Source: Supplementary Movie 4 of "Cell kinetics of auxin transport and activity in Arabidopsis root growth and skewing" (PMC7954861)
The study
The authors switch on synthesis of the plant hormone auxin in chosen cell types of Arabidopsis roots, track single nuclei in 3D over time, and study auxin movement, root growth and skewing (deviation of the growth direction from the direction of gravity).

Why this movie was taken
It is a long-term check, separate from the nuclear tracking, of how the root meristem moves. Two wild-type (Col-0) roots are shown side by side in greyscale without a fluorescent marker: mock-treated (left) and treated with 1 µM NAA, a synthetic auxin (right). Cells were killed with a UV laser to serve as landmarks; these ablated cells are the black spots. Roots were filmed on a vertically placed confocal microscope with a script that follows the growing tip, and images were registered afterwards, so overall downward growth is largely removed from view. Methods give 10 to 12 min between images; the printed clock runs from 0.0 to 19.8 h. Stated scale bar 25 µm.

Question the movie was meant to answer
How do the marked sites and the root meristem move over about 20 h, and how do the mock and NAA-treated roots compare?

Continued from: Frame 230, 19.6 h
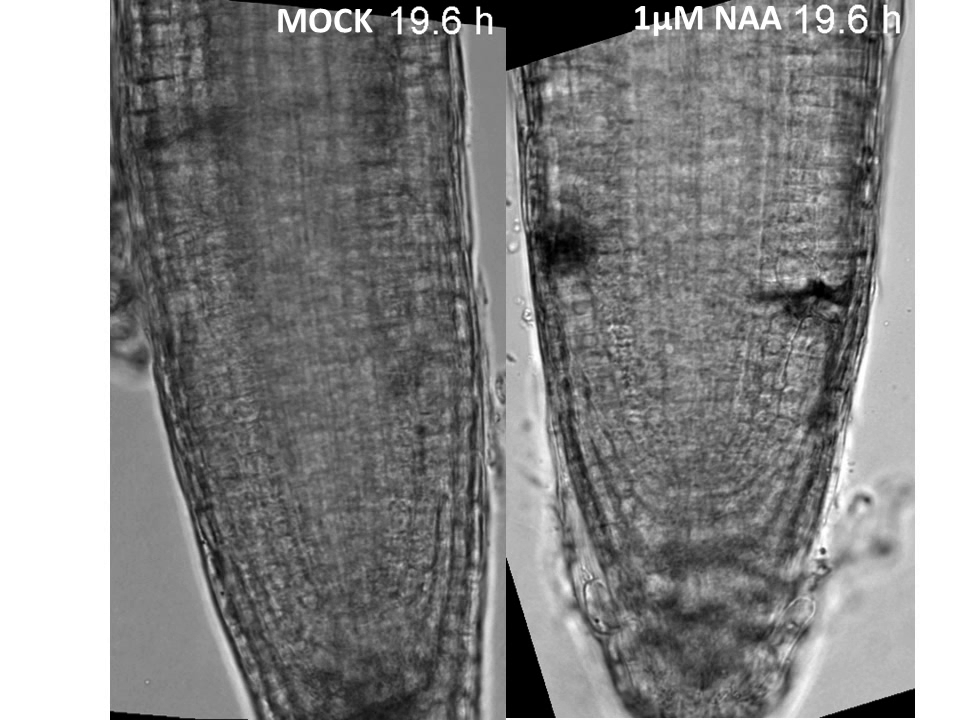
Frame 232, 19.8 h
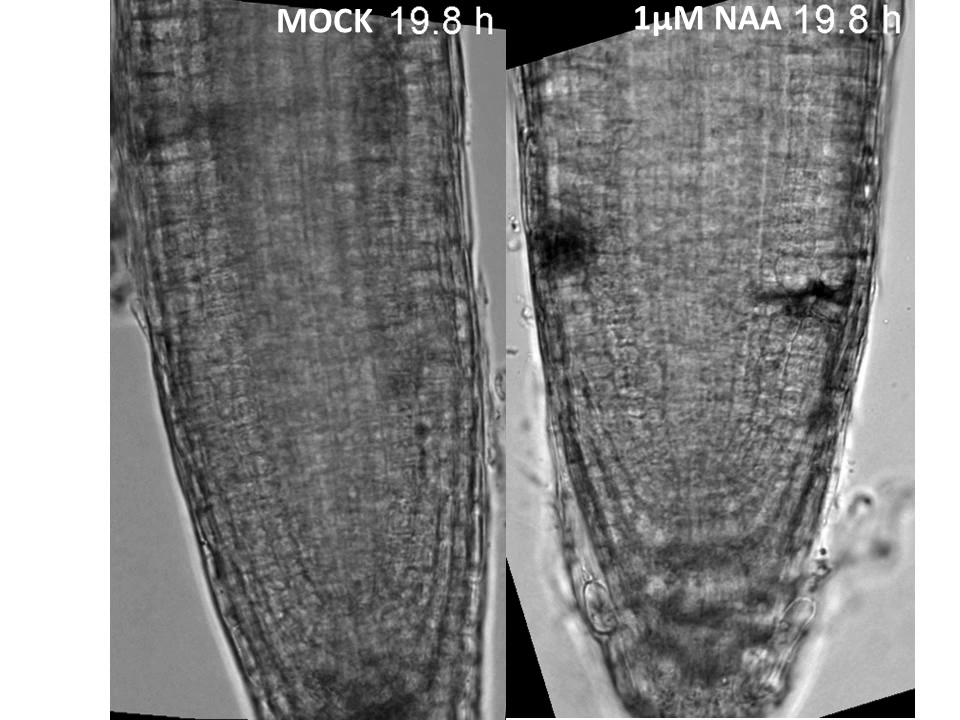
The mock root is still advancing quickly while its meristem barely changes over this short interval. The clump of shed, probably cap-derived cells falls back along the flank by roughly a sixth of a root width, while the faint dead sites hold their places. That supports the earlier estimate of somewhat under a root width per hour, if the clump sits still in the medium, with most elongation occurring above this field. Further rotation cannot be judged, because the living files also change focus.

In the NAA root, both dead sites stay fixed and small loose particles slip back only slightly, so the tip still creeps. The blurred shed cells keep pace with it, perhaps because they remain attached, so they are a poor ruler for its advance.

Over 20 h, the mock tip probably turned past half a turn as it grew; the NAA tip showed little expansion or twist. Auxin may suppress twist by restraining elongation, but one root each cannot establish that.

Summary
A root tip advances because meristem cells divide and expand slowly while cells farther shootward elongate faster. Laser-killed cells stay embedded in this tissue and report its growth and turning.

In the mock root, the landmarks on opposite flanks converge on the midline by about 6.6 h, pass each other by 9.2 h and reach the opposite flanks by 14.4 h. The tip has therefore probably made about half a turn about its long axis, and it seems to continue turning to 19 h. The gap between the paired sites roughly doubles by 14.4 h, a fairly steady 5% or so per hour. Shed cap cells suggest an advance of about a root width per hour late on.

In the NAA root, the two main dead sites keep their flanks and their difference in height. Tissue between them and the columella lengthens by only about a fifth over 20 h, and more than a third of that comes in the first 2.6 h. Expansion then falls from more than 2% to about 1% per hour by 4 h and lower later, and particles beside the root suggest its advance slows about fivefold by 9 h. Its cell files also spread sideways by about a tenth, perhaps by radial growth, although a focus shift could contribute. The stacked columella persists, and outer cap cells loosen from about 1.2 h onward, so growth is restrained while cap turnover continues.

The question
The movie answers this partly. Qualitatively, the roots differ clearly: mock landmarks recede shootward, spread apart and trade flanks (0.0, 2.6, 9.2 and 14.4 h), which fits an expanding, rotating meristem. NAA landmarks stay near their flanks (0.0 through 19.8 h), with early slow expansion that wanes and no obvious twist.

Rotation is inferred from a single optical plane. The blurring and later sharpening of sites support it, but its exact angle and handedness cannot be read. Late mock landmarks are faint at 19.8 h, so movement after about 15 h is less certain. Registration removes true growth rate and direction, so skewing itself is not measured. With one root each, an NAA effect is suggested, not established. In the study's companion movie of a second pair, the mock tip swings to either side while the NAA tip changes direction little, which agrees.

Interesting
1. The mock landmarks at different heights turn nearly together, the upper one perhaps slightly ahead, so the meristem may rotate almost as a rigid body, with torsion arising in the elongation zone above. NAA might then suppress rotation by limiting elongation there. I am fairly confident of the rotation, but the source is a guess. Filming marks in 3D along both zones, with an auxin-independent growth inhibitor as a comparison, would test it.

2. In the NAA root, cap cells round up and detach although the tip barely advances, so cap loosening may not need rapid growth or soil-like shear. I am moderately sure. Counting shed layers in many roots, with cap-maturation markers and mutants, would test whether auxin changes the rate.

3. One broad dead site in the NAA root collapses into a thin, branched remnant by 9.2 h, and the mock single site is also thin at 14.4 h. Turgid neighbours probably squeeze into the space. Collapse is fairly clear for NAA but confounded by rotation in mock. Membrane and division markers would show whether neighbours only expand or also make the restorative divisions seen on the inner side of ablated Arabidopsis root cells (PMC6506278).

